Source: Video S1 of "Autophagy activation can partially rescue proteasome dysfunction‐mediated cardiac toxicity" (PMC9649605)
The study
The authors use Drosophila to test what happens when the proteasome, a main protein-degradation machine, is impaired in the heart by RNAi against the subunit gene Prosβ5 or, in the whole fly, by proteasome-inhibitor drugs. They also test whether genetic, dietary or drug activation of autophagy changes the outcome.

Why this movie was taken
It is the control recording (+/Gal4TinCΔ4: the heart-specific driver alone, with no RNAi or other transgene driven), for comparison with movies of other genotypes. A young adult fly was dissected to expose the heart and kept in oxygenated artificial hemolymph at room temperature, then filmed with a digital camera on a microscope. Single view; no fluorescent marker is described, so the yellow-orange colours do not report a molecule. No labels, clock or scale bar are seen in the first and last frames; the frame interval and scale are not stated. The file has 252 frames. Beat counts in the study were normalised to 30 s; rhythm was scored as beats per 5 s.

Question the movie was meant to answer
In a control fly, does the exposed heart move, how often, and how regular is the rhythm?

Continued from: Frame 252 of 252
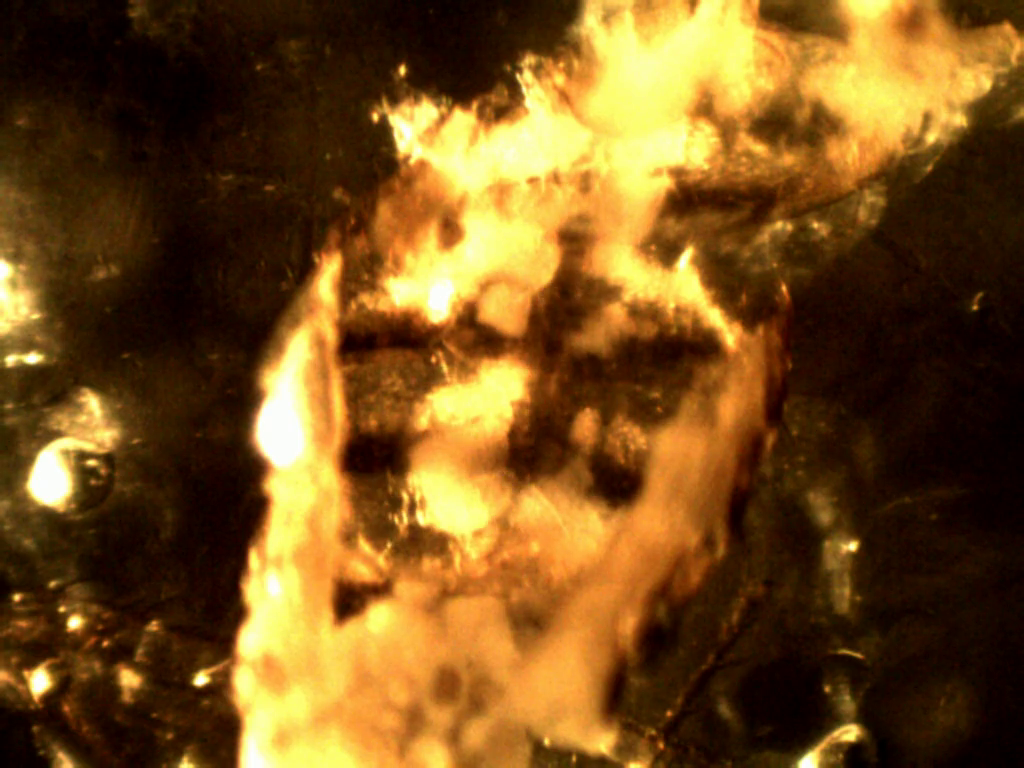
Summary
The adult fly heart is a thin muscular tube whose cardiomyocytes trigger their own beat: membrane excitation releases calcium, actomyosin narrows the tube, and calcium reuptake with elastic recoil reopens it. Here, probable fat body hides the wall and lumen, so the beat is inferred from attached tissue. No frame interval is given, so times are frame numbers. With each beat a block-shaped lobule and an end lobe are drawn together along the midline, a lengthwise streak appears between them, and all then return. The opening beats come about every 2.7 frames. The tissue then rests through about frames 24–30 and 36–43, beats about every three frames up to frame 96, and rests again at 102–105. From frame 106 to the end it beats about every 2.6 frames without a pause. During the early pauses a small midline site beyond the block-shaped lobule still jerks by itself. After about frame 165 the end lobe rests slightly nearer the block-shaped lobule, while one flank's outer edge brightens and bulges slightly outward. No lasting contracture is seen. This fits a heart that beats throughout, with early pauses and a later steady rhythm, although residual muscle could contribute.

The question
The movie answers largely in frames, not in seconds. Tissue in the heart region moves in about 88 excursions over 252 frames, one of them only partial. If sampling is adequate, that is one beat per 2.5–3 frames; aliasing is possible and no interval is stated, so I cannot give beats per 30 s. Regularity changes: three pauses interrupt the first 106 frames, the longest gap between beats being about nine frames, whereas the last 56 intervals are all about two to three frames, as a steady beat sampled this coarsely would give. The control rhythm is therefore mostly regular but not free of pauses. In the study's separate Prosβ5 RNAi movie, the heart region rests for tens of frames at a time (up to about 68), though its frame interval is also unknown and it is a single fly.

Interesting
1. During the early pauses, a site at one end of the moving midline jerks while the end lobe rests, and at frame 28 the pull fades along the way. Excitation may start at one end and fail to spread; gut or thoracic muscle could instead be twitching. Confidence is moderate for the motion, low for the cause. Calcium imaging along the cleared tube would test it.

2. Tempo changes across the pauses, from about 2.7 to three and then 2.6 frames per beat. Adult fly hearts alternate between forward and backward beats under separate innervation (PMC12965717), so a change of pacemaker site is possible, but the frame spacing is too coarse to show direction. Confidence is moderate for the tempo, low for the cause. High-speed filming at two points along the tube would decide.

3. After about frame 165 the end lobe's resting place shifts and its travel falls by about a third, while the block-shaped lobule and streak move as before; one flank's edge brightens over the same period, to about frame 205. Resettling tissue or fluid, or relaxing body-wall muscle, could link these; changed glare may contribute to the brightening. Confidence is moderate for the change, low for its cause. Tracking cuticle landmarks under diffuse light, with and without blocking neuromuscular input, would help.

